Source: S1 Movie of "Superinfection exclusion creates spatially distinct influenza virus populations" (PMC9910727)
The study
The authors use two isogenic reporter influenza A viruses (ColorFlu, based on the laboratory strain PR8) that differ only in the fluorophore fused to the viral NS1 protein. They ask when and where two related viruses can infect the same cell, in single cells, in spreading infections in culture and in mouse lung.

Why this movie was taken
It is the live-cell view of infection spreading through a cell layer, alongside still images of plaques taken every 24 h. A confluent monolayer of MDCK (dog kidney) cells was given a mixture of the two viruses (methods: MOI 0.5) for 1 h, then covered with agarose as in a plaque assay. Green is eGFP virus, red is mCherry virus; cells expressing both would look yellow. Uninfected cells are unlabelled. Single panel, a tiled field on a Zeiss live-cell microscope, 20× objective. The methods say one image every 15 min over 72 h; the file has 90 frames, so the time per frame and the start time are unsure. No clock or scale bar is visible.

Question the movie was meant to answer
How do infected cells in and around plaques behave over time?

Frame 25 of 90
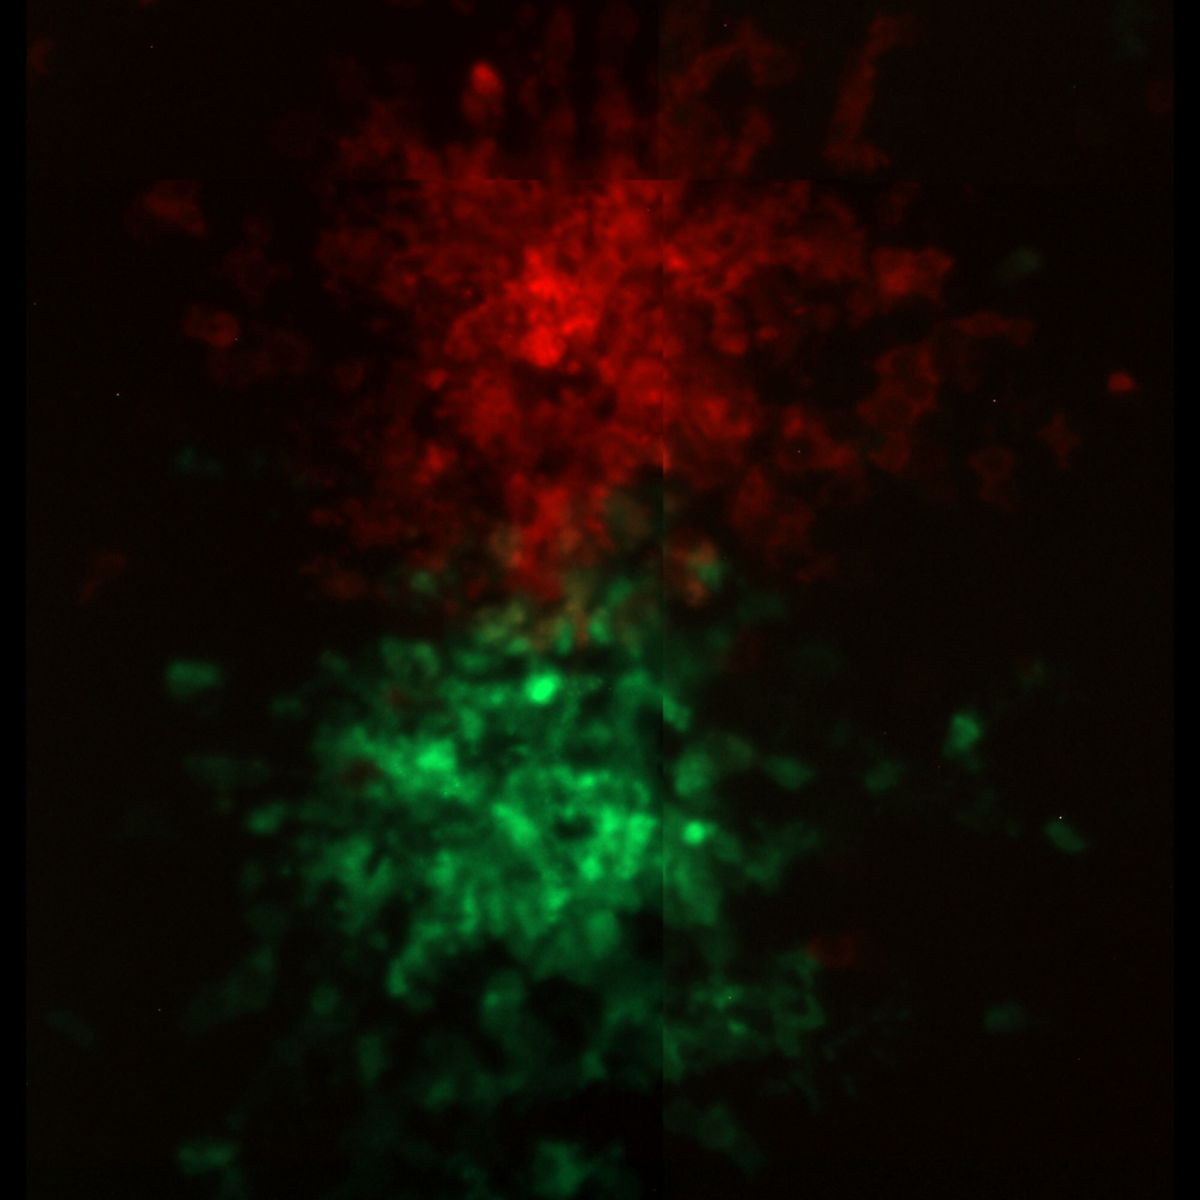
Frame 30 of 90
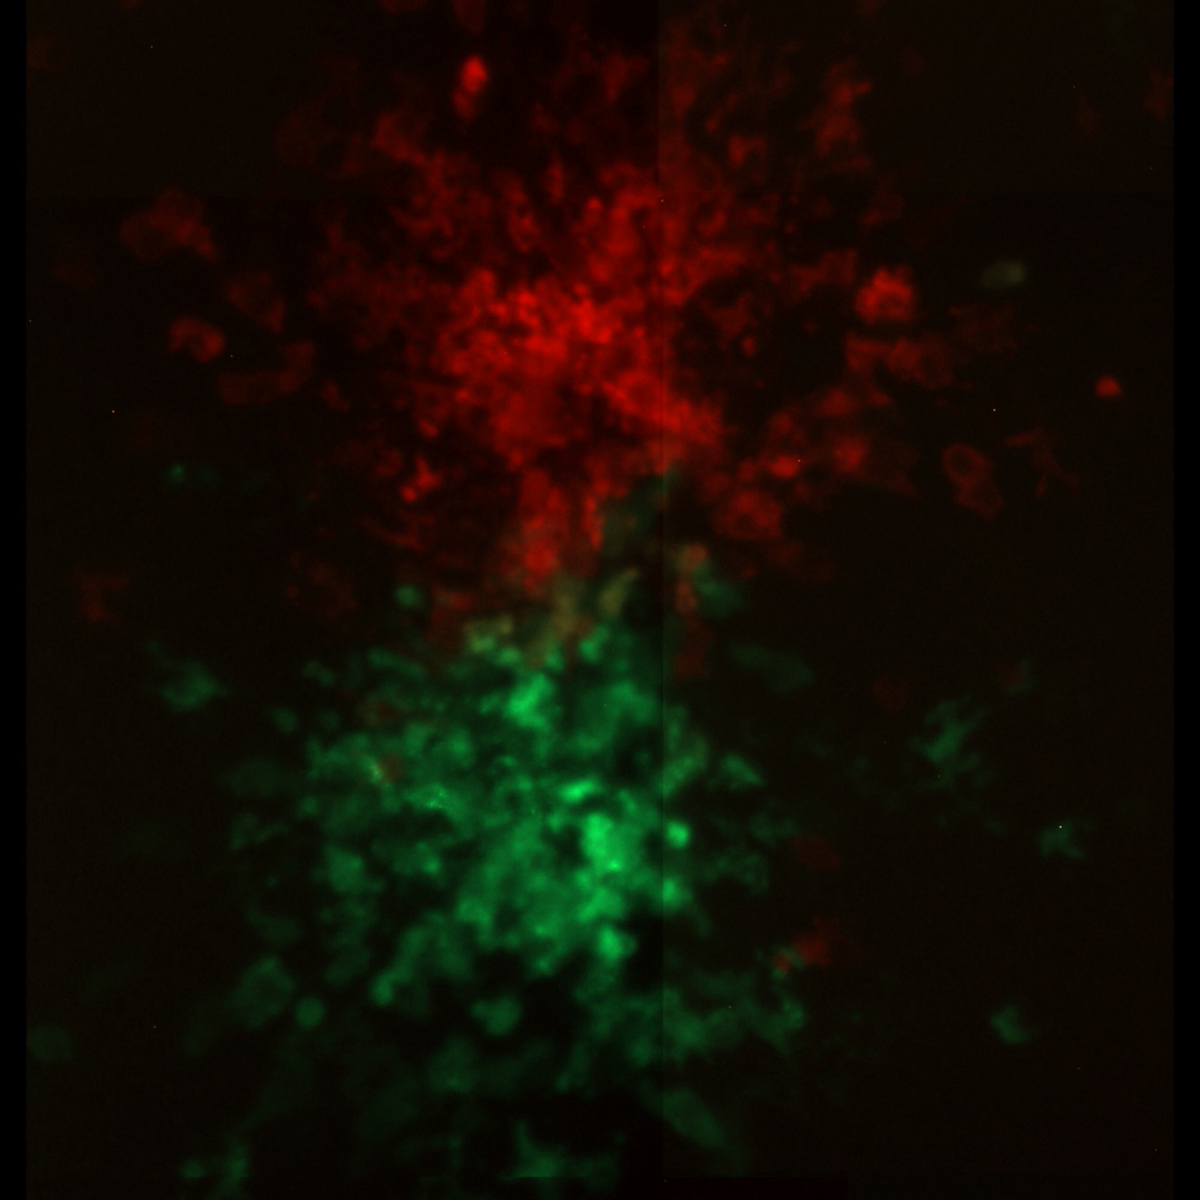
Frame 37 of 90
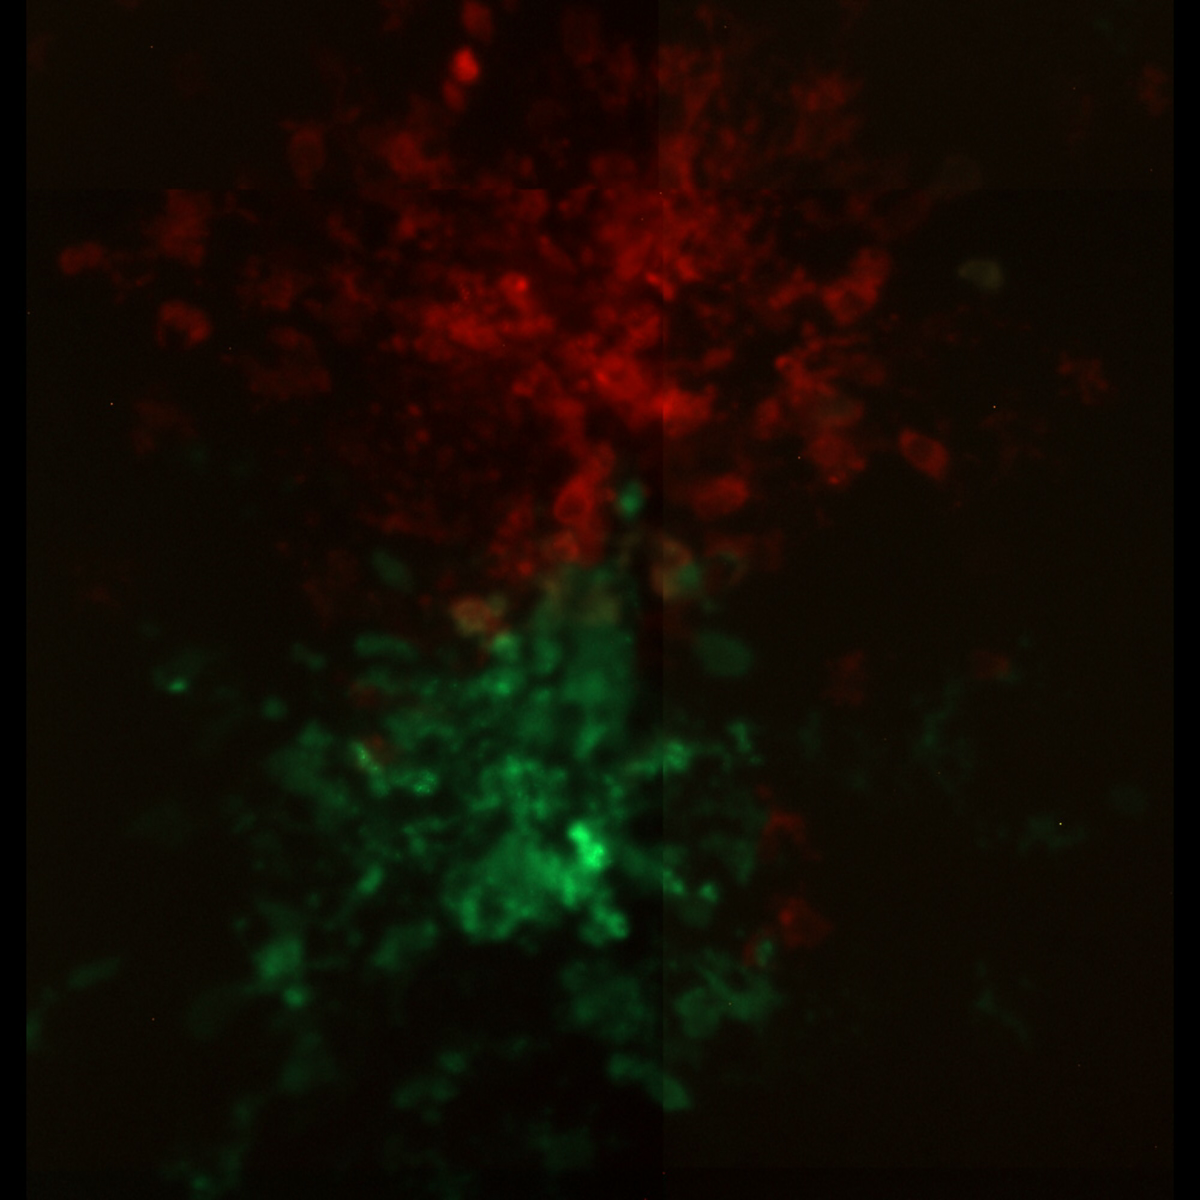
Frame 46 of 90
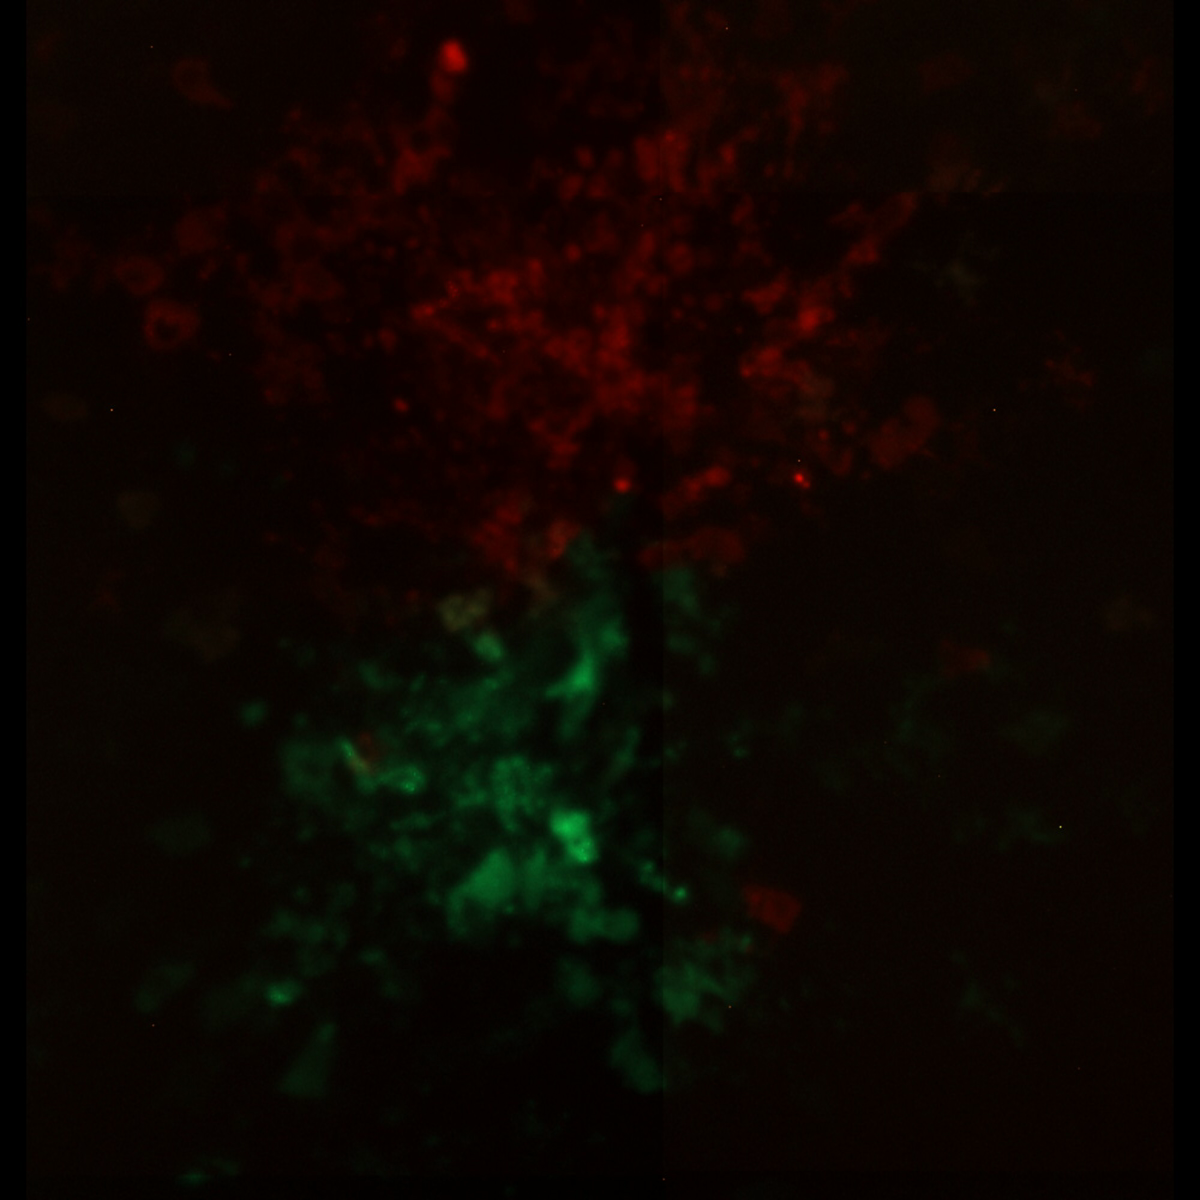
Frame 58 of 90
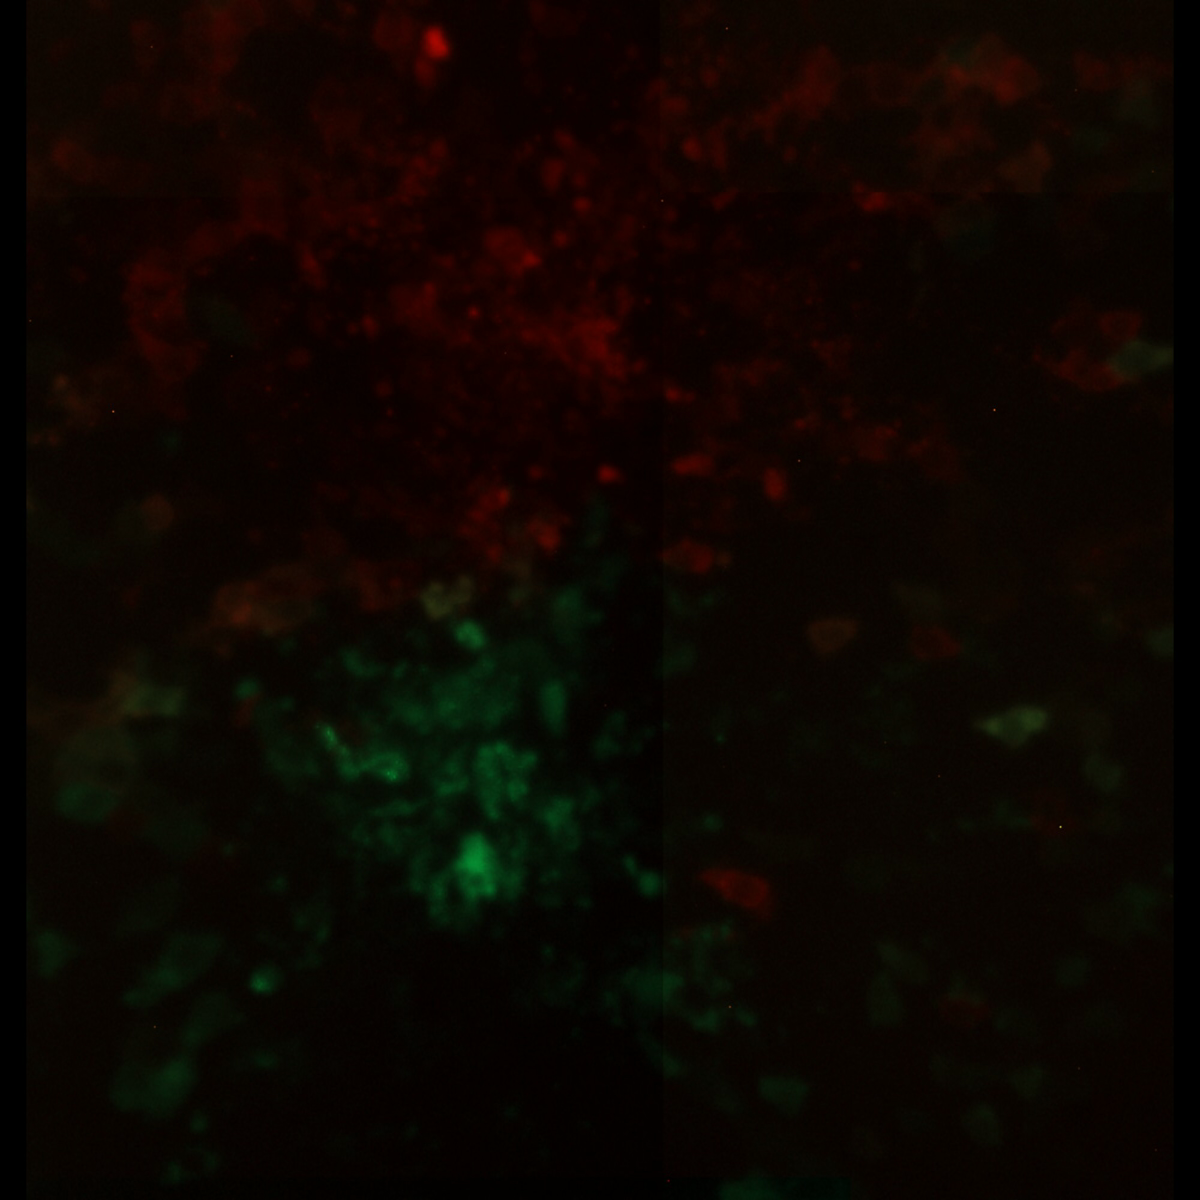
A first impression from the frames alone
Some of the first isolated distant cells express both viruses where single-virus cells are still few. Seen: a faint cell with both signals sits alone beyond the mCherry focus from about frame 28. Another rises alone in the dark region from about frame 44, when only a few single-virus cells are visible nearby. Established: if virions arrive independently at low density, single infections should greatly outnumber double ones. Many influenza virions also fail to deliver or express a full set of genome segments, so a second virus can rescue expression. Inference: both viruses may arrive together (aggregates, debris or virus from a coinfected cell), or cells may cross the NS1 detection threshold mainly when two partial genomes complement each other. In either case visible double-positives would exceed a Poisson expectation. Chance and autofluorescence remain open because there are only two cells.

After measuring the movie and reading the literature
A few scattered influenza-infected cells carry both viruses
In a cell layer infected with red and green influenza viruses, a few scattered cells outside the two main patches carry both viruses; late in the movie such cells are more common than local density predicts, but the earliest evidence rests on very few cells and the cause is untested.

Untested first: what causes the double cells cannot be decided from this movie, the early frames hold too few cells to serve as a control, and there is no second movie.

Two influenza viruses differing only in colour spread through a dog-kidney cell layer, forming a red patch and a green patch. The first reader noticed two isolated cells expressing both. Both are real (2 of 2). One, on the flank of the red patch, turns green from about frame 19 and red a few frames later; the other, right of the green patch, turns green from about frame 40 and red from about 45. Bright single-colour pixels show essentially nothing in the other channel, and red:green ratios differ between double cells, so bleed-through and uniform autofluorescence do not explain them.

Is this more than chance? In the area right of the green patch, at frame 52, 2 of 7 red and 2 of 6 green objects are mostly covered by the other colour; displacing one colour by one to two cell widths gives at most 1. But these are the same two cells, and an inner area without them shows no excess at that threshold up to frame 56. At frame 60 it is 3 of 12 red and 5 of 15 green, and at frame 64 7 of 14 and 7 of 18, against 0.4, 1.1, 1.5 and 2.1 expected; here the excess survives removal of the brightest cell, although at frame 60 it fails at the highest threshold away from the edge. On the red flank both green objects at frame 40 are mostly red (2 of 2), a box chosen after seeing one of them.

My first comparison suggested no excess in early frames. That was unsound: the displaced masks reached into the dense patches. Repeated inside a closed box, early frames contain 1-4 red and 4-7 green objects and decide nothing.

So an excess is supported for the late wave in one area, and only suggested for the first isolated cells on which the finding rests. I favour correlated arrival from neighbouring mixed sources, because the firm excess coincides with mixed cells filling the right side and mixed foci are known to stay mixed. Complementation of incomplete genomes may contribute.

The paper uses this movie for cell migration and measures coinfection inside foci and at their boundary. Locally high multiplicity in secondary spread and enrichment of visibly coinfected cells by incomplete genomes are published. What remains is a small live example of a known kind.

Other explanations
1. Complementation of incomplete genomes, so that double cells become visible preferentially (about 20% as main cause; may contribute). For: established in cell culture (PMC4595279; PMC6684657); B is among the brightest late cells in its region. Against: other double cells are not brighter than single ones (C R8/G5 beside a red-only R16 at frame 52). My earlier argument that it should also act early is withdrawn: early frames have too few cells.
2. Chance (about 15% for the cells up to frame 56; unlikely for frames 60-64). For: up to frame 56 the threshold-5 excess is 2 cells, B and C, and without them it disappears. For A: red neighbours are dense, so a single green arrival could meet red. Against: 2 of 7 red objects at frame 52 where shifts give at most 1; 2 of 2 green objects mostly red on the red flank at frame 40.
3. Cell-to-cell differences in permissiveness or antiviral state (about 12%). Would give the same overlap; no marker here.
4. Optical artefact (about 3%). Against: no crosstalk, varied red:green ratios, matched shapes. Debris beside a cell and a hot pixel near (827,1058) inflate some overlaps; late cells may partly overlap in projection.
Green leads red in A, B and D; in C and E red is equal or leads. This could be arrival order, dose or reporter maturation.

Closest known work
Nearest: PMC6684657 (opened). Same: influenza in MDCK, secondary spread gives locally high multiplicity that complements incomplete genomes. Differs: flow cytometry, helper virus and models. Left as new here: live frames of a few scattered two-colour cells outside single-colour foci, one field.
PMC4595279 (opened): incomplete genomes raise the share of positive cells that are dually positive; single-cycle random inoculation, HA staining.
PMC3681746 (opened): coinfection departs from Poisson, partly attributed to non-infectious particles, and rises with spread; bulk assays.
PMC6212824 (opened): semi-infectious particles raise coinfection and superinfection; no spatial data.
PMC10294670 (opened): local virion shedding sets cellular coinfection, by imaging; no two-colour late outliers.
PMC5826275 (opened): low-MOI single cells, coinfection rare; single-cycle.
PMC5350468 (not opened, abstract): poliovirus, more than one parent in 5 to 7% of plaques at very low MOI.
PMC9910727 (source, opened).

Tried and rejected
Bleed-through, rejected. Uniform autofluorescence, rejected by varied ratios and time courses. Background subtraction failed at the black right border and was replaced by a crop at x=1166. Whole-box product of frequencies (D 5 against 1.0 at frame 52) splits cells and ignores clustering, so not relied on. Shifts reaching outside the box bring in the dense foci; their flat early result was rejected as a control after a check. Left box rejected because it contains the foci. A check failed on import; a check returned no output. No time in hours is given because the frame interval is uncertain.

